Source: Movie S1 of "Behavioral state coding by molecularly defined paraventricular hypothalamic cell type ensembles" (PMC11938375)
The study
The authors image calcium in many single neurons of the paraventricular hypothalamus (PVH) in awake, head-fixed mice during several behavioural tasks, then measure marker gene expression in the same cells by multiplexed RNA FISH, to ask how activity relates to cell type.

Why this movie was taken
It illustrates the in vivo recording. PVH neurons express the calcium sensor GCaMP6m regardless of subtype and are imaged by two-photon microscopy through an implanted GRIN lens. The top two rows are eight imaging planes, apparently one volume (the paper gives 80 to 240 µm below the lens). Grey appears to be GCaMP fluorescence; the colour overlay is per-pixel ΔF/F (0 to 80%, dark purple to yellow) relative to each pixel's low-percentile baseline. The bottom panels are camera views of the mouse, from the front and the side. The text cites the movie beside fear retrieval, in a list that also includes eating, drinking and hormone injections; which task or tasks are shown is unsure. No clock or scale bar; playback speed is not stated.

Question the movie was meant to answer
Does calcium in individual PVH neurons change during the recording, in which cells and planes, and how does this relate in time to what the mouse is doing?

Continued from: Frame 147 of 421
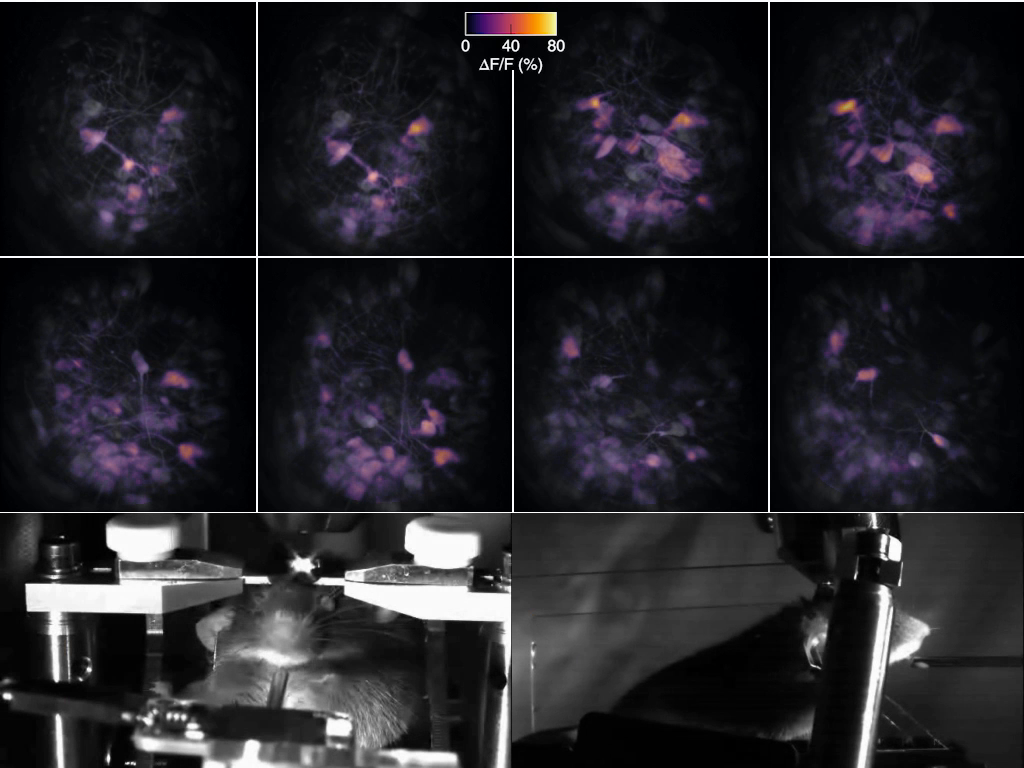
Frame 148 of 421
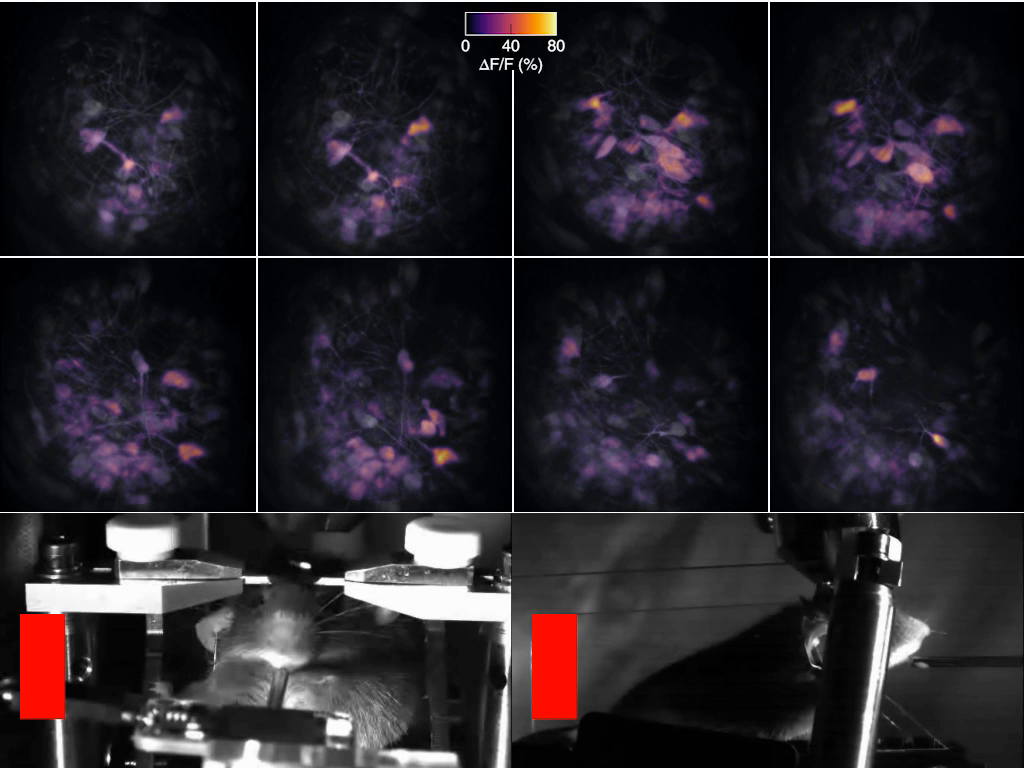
A marker block now appears on both camera views, probably flagging a stimulus or trial period, but most of the PVH has not yet responded. Upper lateral, central and dendritic signals stay close to their previous levels, so there is no population-wide calcium surge in this first frame.

One neuron does step up clearly: the lower of the two eighth-plane cells reaches about 65%, from roughly 40% a frame earlier, while its upper neighbour barely changes. That split weakens the earlier suggestion that these two share one input, and a rise this sharp at marker onset makes it a candidate responder, although it was already climbing. The lower lateral cell also brightens, to about 70%, but only in the sixth plane; its fifth-plane match is unchanged. A small axial shift could do this, and the cell was already fluctuating, so its rise may not be evoked. One small soma in the first plane fades.

GCaMP6m lags spiking, so any wider response could still be building. The mouse shifts its snout and whiskers slightly, with no startle and no tongue contact, leaving the marked event's identity open.

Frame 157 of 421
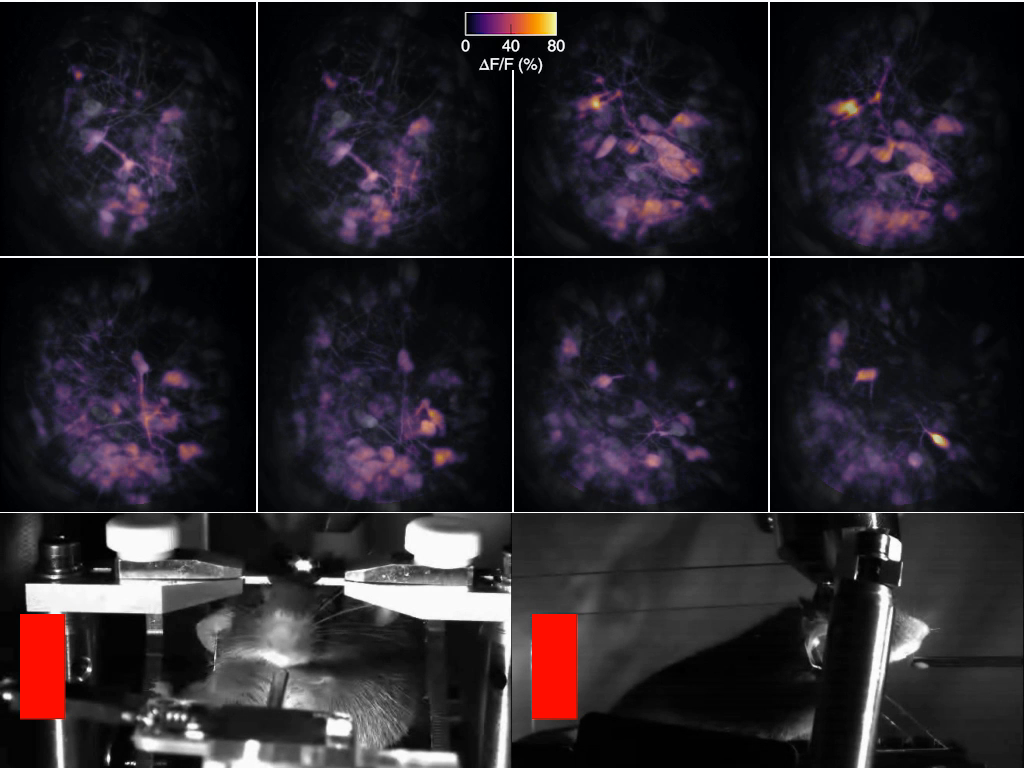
PVH neurons now respond widely while the marker stays on: calcium averaged over all planes climbs for about ten frames, back to the level reached when the spout arrived. The lower eighth-plane neuron leads, reaching the top of the scale in the frame after marker onset and staying high. Others build more slowly, including the upper lateral soma of the fourth plane, clustered low somata in the first five planes, and a small structure in the first two planes that had been silent. Much of the new calcium is dendritic. In the third and fourth planes, branches beside the upper lateral soma fill in the second half of the interval, and the fifth plane's process climbs to roughly 45% while its soma lags, as before. Synaptic drive evoked by the marked event would explain the delay and the dendritic signal.

The mouse stops moving its snout, jaw and whiskers over the same few frames and does not lick, although the spout is still there. Movement therefore cannot account for this rise, unlike the first one. Stillness without licking fits freezing or startled attention to a cue; in other work, mice suppress licking during a shock-paired tone [PMC8831648]. What the marker denotes is not shown, however, and licking was already sparse.

The response stays selective: a small third- and fourth-plane soma loses about half its signal, and other lateral cells do not gain.

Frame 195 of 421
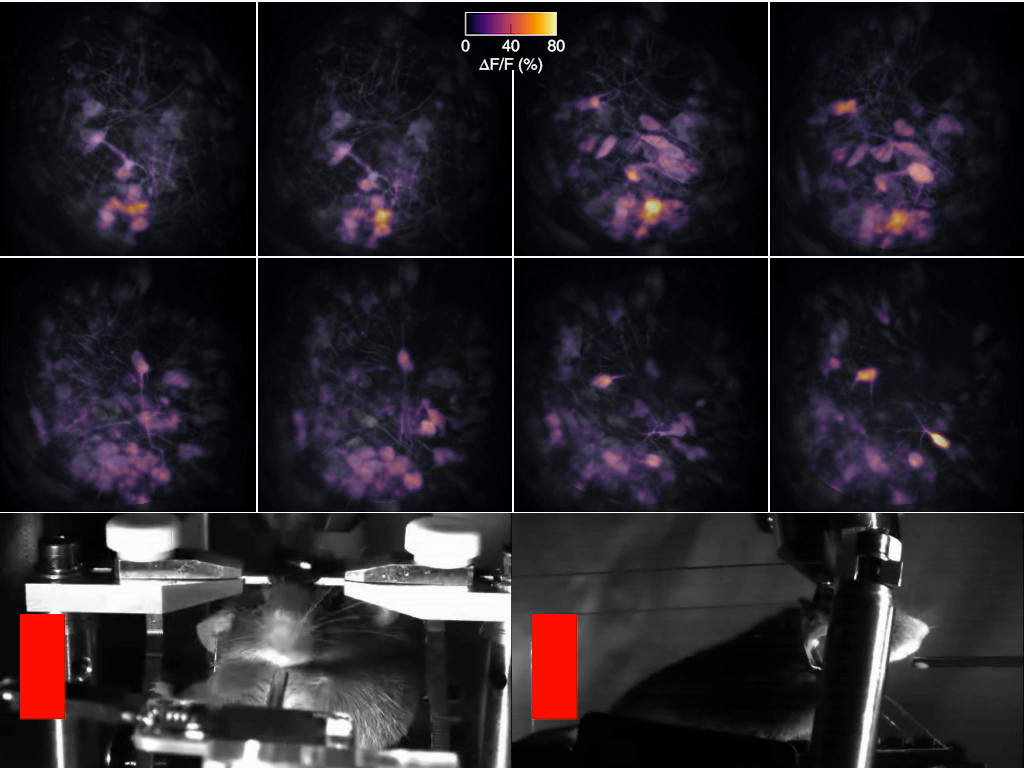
PVH activity is consolidating into a compact group of low somata while the dendritic response fades, with the marker still on. The population signal holds near its peak and then slips a little. The clustered low cells gain calcium steadily across the first four planes, to about 75–80% in the third and 65–75% in the second, so firing probably continues faster than calcium is cleared. These are not the low third-plane soma that responded to the spout: that cell, close beside them, stays low here, while the ramping cells rose little when the spout arrived. Neighbouring neurons thus differ in which event they follow.

The small structure in the first two planes flares to nearly 80% and then empties. The branches beside the upper lateral soma clear early, and that soma and the lateral cells of the first six planes weaken. The fifth plane's process also falls while its soma rises slightly, so the earlier dendritic drive was transient.

The two eighth-plane neurons stay high, and the upper one gains together with its seventh-plane match, which favours firing over axial shift.

The mouse stays almost motionless and never licks the spout in front of it, so movement does not explain the ramp. A threat state with freezing, or sustained expectation, fits better than drinking; slow spontaneous drive remains possible.

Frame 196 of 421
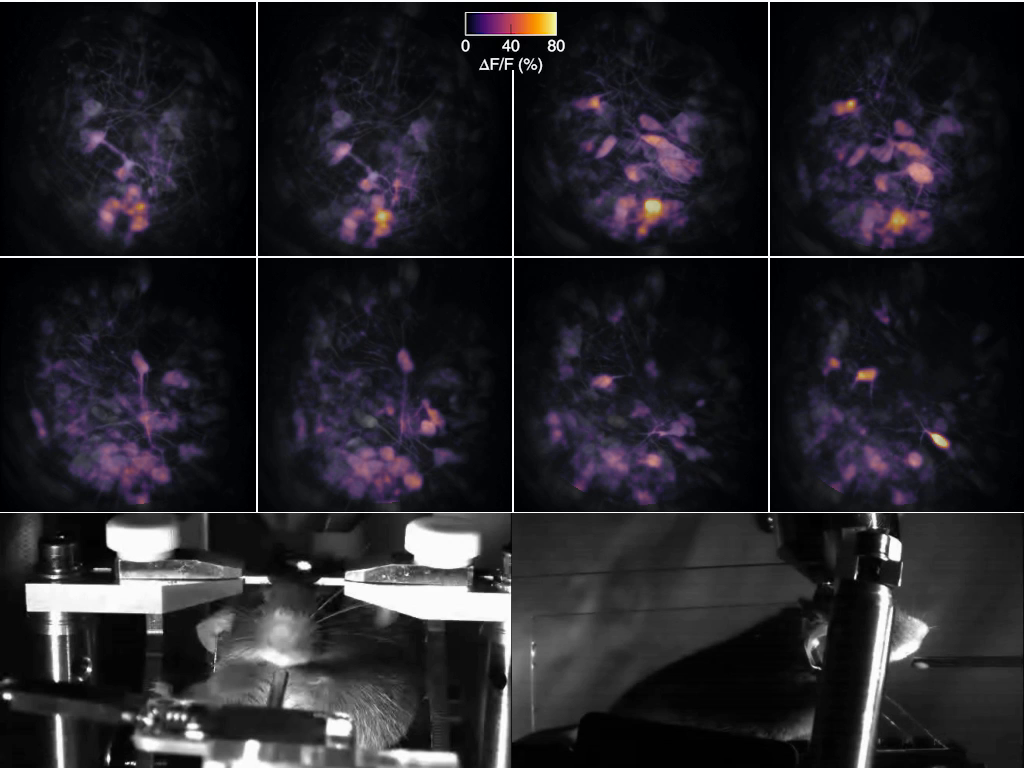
The marker has just gone off, about 48 frames after it appeared, and the PVH has not visibly changed its activity in response. The low clustered somata still hold high calcium, at roughly 70–80% in the third plane and around 60–65% in the second. Both eighth-plane neurons also stay high, and the fifth plane's long-process neuron remains modestly active. The small differences in the first-plane cluster and central third-plane cells are no larger than ordinary frame-to-frame fluctuation.

This single step is too short to tell continued firing from calcium left by earlier spikes, because GCaMP6m clears slowly. The mouse stays still, with no startle, reach or feeding, so the marker's end brings no visible behavioural event. A defined period with little movement would fit a conditioned cue, but does not establish one. If the low cluster now falls together across planes, its ramp was probably tied to the marked period; if it persists, a lasting internal state or spontaneous drive becomes more likely.

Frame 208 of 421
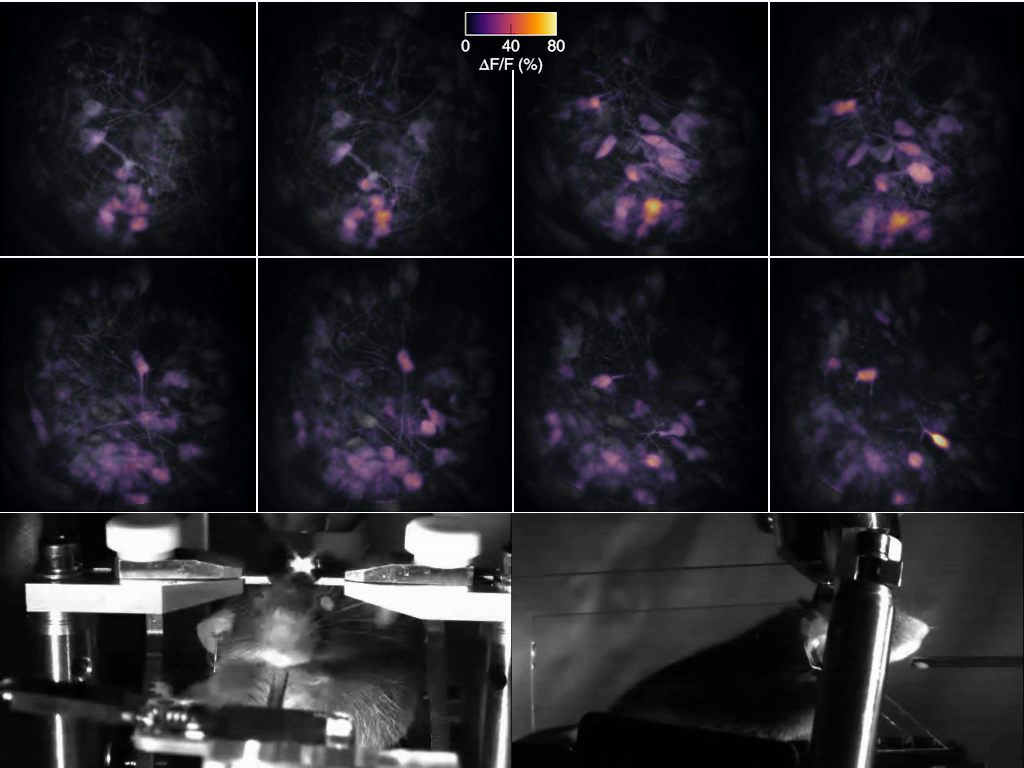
Most active PVH neurons lose calcium soon after the marker ends, and the population gives up about a third of its above-rest signal within a dozen frames. The low cluster weakens across the first four planes: the third-plane soma holds early, then slips to roughly 65–70%, and its second-plane neighbours fall to about 50–55%. Clustered somata in the fifth and sixth planes also fade, as does neuropil around them. Reduced firing with slow calcium clearance fits this, and loss in many planes together argues against a simple axial shift.

The decline is uneven. The upper eighth-plane neuron falls to around 50%, while the lower one stays at the top of the scale, so a global brightness change explains it poorly. In the fifth plane's long-process neuron, the process dims more than the soma, probably because synaptic drive wanes or thin processes clear calcium faster.

The steep part of the fall follows the marker's end, which favours a response tied to the marked period. A slight decline had already begun shortly before, so a response running down on its own is not excluded. The mouse stays still and does not go back to licking, although the spout is within reach; calcium therefore falls without any visible change in behaviour.

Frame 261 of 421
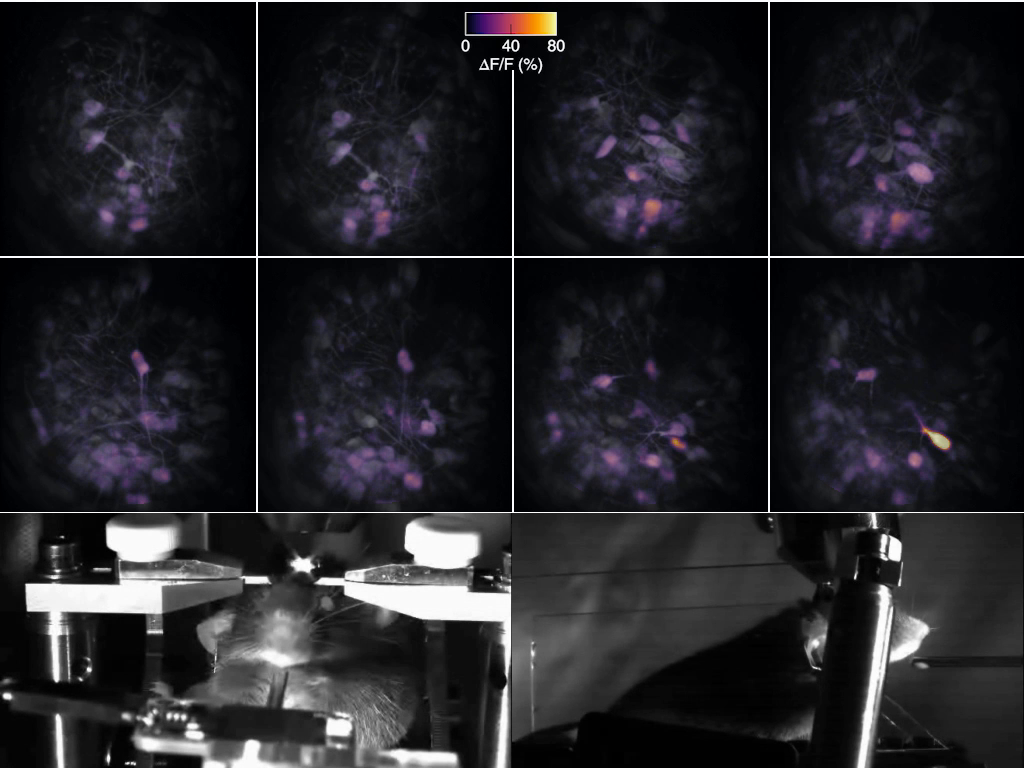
Calcium keeps draining from much of the PVH after the marker period, more slowly than just after it ended, while one deep neuron goes the other way. The upper lateral soma of the third and fourth planes fades to about 10%. The low cluster falls more slowly, to about 50% in the third plane and 35–40% in the second, and the upper eighth-plane neuron also weakens. The different speeds suggest firing tapers separately in each cell, with clearance smoothing the decline.

The lower eighth-plane neuron, at the top of the scale since just after marker onset, stays there, and the saturated area widens over its soma. Signal fills its proximal process and builds at its seventh-plane match from early in the interval. Sustained, strong firing probably drives this, outlasting the marker in one cell while most others recover. A single-frame flicker of the fifth plane's long-process soma in the seventh plane at the end hints at a small axial shift, but that cannot explain so gradual a build-up.

The mouse stays quiet with the spout just below its mouth and does not lick, so neither drinking nor movement explains this neuron's persistence; intrinsic drive or a lasting internal state remains possible.

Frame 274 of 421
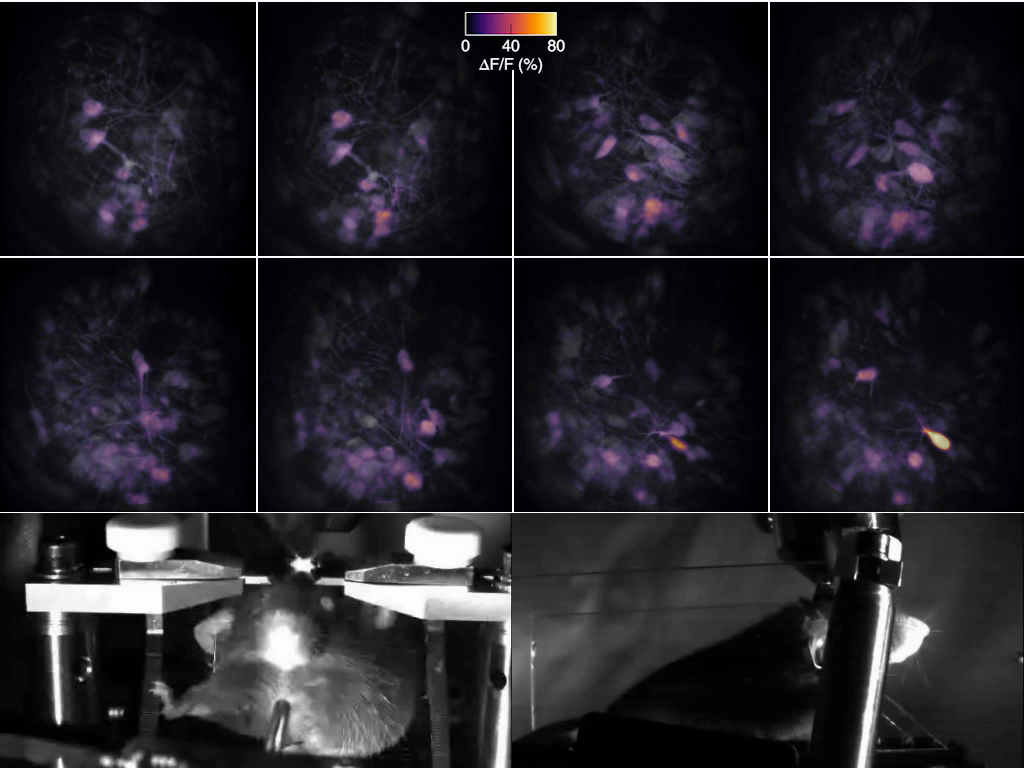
Withdrawal of the spout brings a small, brief-looking rise in PVH calcium. The signal is nearly steady until the spout starts back, then climbs within two frames in all planes, though it is far smaller than the surge at its arrival. The lower eighth-plane neuron stays saturated, and the low third-plane soma remains near 50%.

The gain is selective. The upper paired somata of the first two planes reach roughly 30% a frame before the spout visibly moves. The early-recruited neuron at the head of the thick process, a lateral sixth-plane soma, the upper eighth-plane neuron and some low second-plane somata follow as the spout retreats. The pair rose little when the spout arrived, so they are not simply arrival cells. A cue outside the cameras, such as the sound of the moving holder, could reach the mouse first; spontaneous firing in the pair is also possible. Salience, or movement near the face, fits the shared part better than loss of drink, since the mouse was not licking.

Brain displacement during withdrawal could add to a rise this brief, but the mouse is quiet, with only slight snout and whisker changes. Its outstretched forepaw was already partly visible behind the holder, so the fuller view now is not a new reach.

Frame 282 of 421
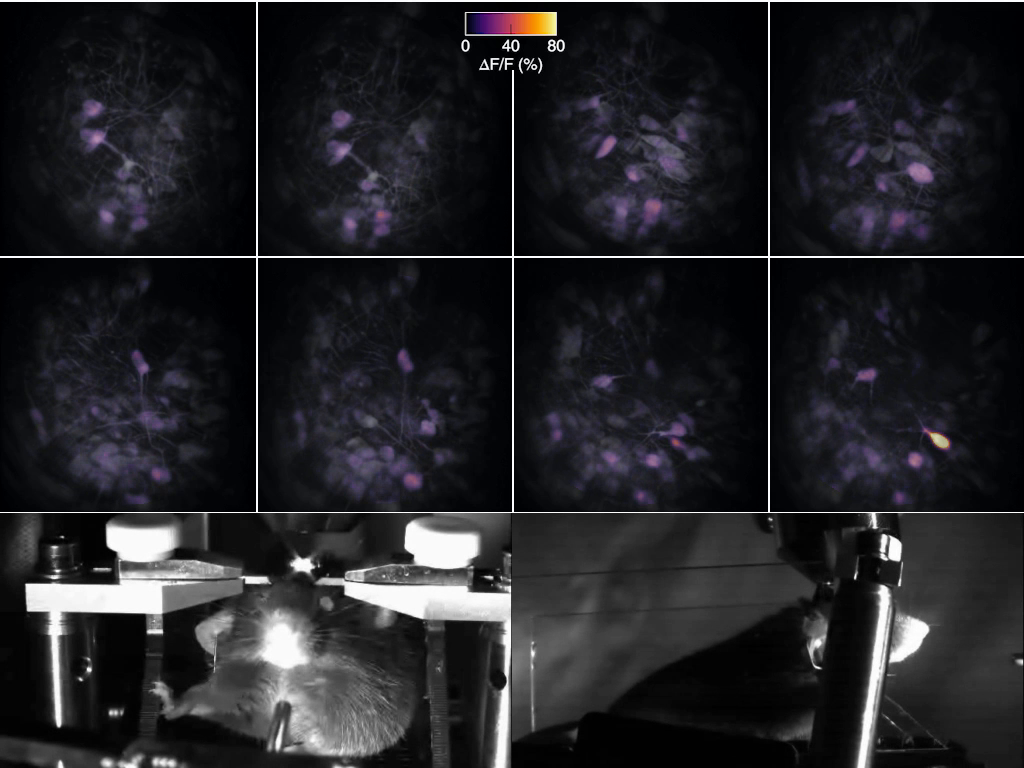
PVH neurons lose calcium across all planes once the spout has gone, and the population drops below its level before withdrawal. Having been nearly level for some tens of frames, it now falls in less than ten. The lateral sixth-plane soma and an upper lateral third-plane soma fade early. The low third-plane soma holds until late, then falls from roughly 50% to the low 30s, with its second-plane neighbours also falling. The rises at withdrawal were therefore brief. The timing suggests that the spout's presence, or the expectation and arousal around it, had kept part of the PVH active even though the mouse was not licking; a chance end to the earlier slow decline cannot be ruled out from one withdrawal.

The lower eighth-plane neuron stays at the top of the scale while others clear, so it is probably still firing and does not need the spout nearby over this interval. Its signal in the seventh plane weakens, however, so a fall hidden above the 80% ceiling, or a small axial shift, remains possible. The upper eighth-plane neuron fades to about 25–30%.

The mouse changes its snout and whisker position slightly but otherwise stays still, with no licking or reach to explain the decline.

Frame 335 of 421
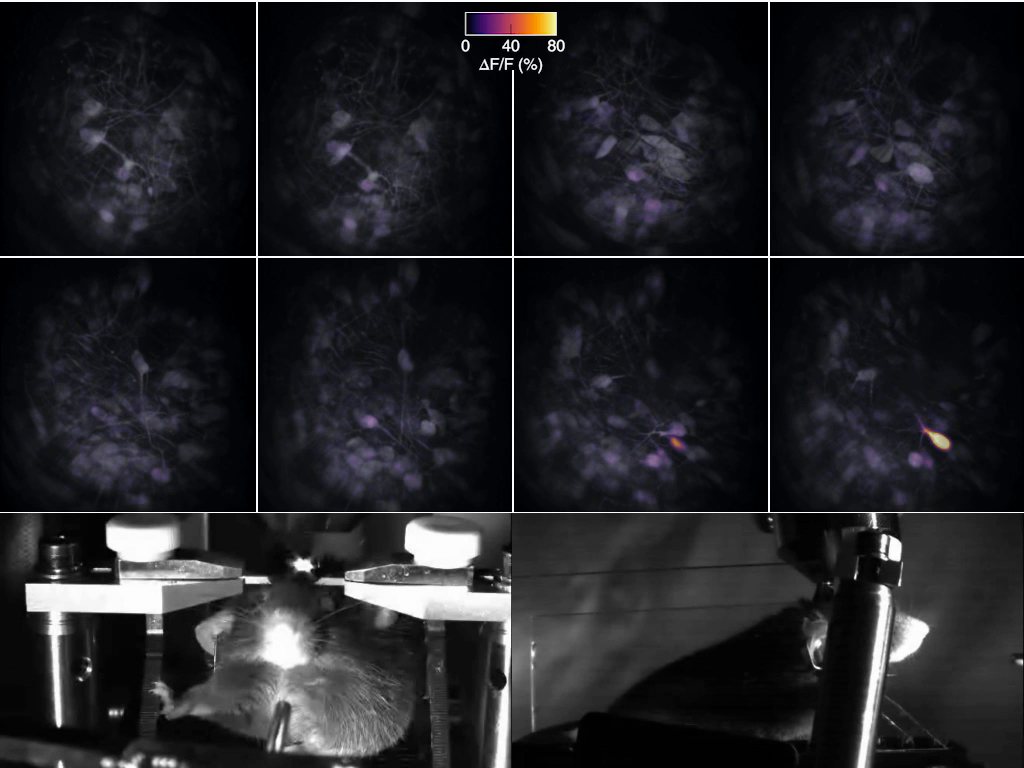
The imaged PVH completes its fall within the first few frames, to a level just above that before the spout arrived, and then stays nearly flat, probably because firing has slowed and residual calcium has been cleared. Individual cells trail behind. The paired upper somata of the first two planes fade early and the central fourth-plane soma late. The low third-plane soma slips from roughly 30% to about 15%, while the fifth plane's long-process neuron and the upper eighth-plane neuron nearly empty. This staggered tail far outlasts a single GCaMP transient, so drive probably wanes at different rates in different cells.

The lower eighth-plane neuron remains saturated. Its seventh-plane match, which is below the ceiling, fluctuates between about 25 and 50% and recovers from its low start, which weakens the earlier concern about a hidden decline and supports continued firing.

A small central sixth-plane soma rises modestly, to about 15–20%, so individual activity continues. The mouse hardly moves: stillness alone therefore does not specify the PVH state, since earlier stillness accompanied much higher calcium.

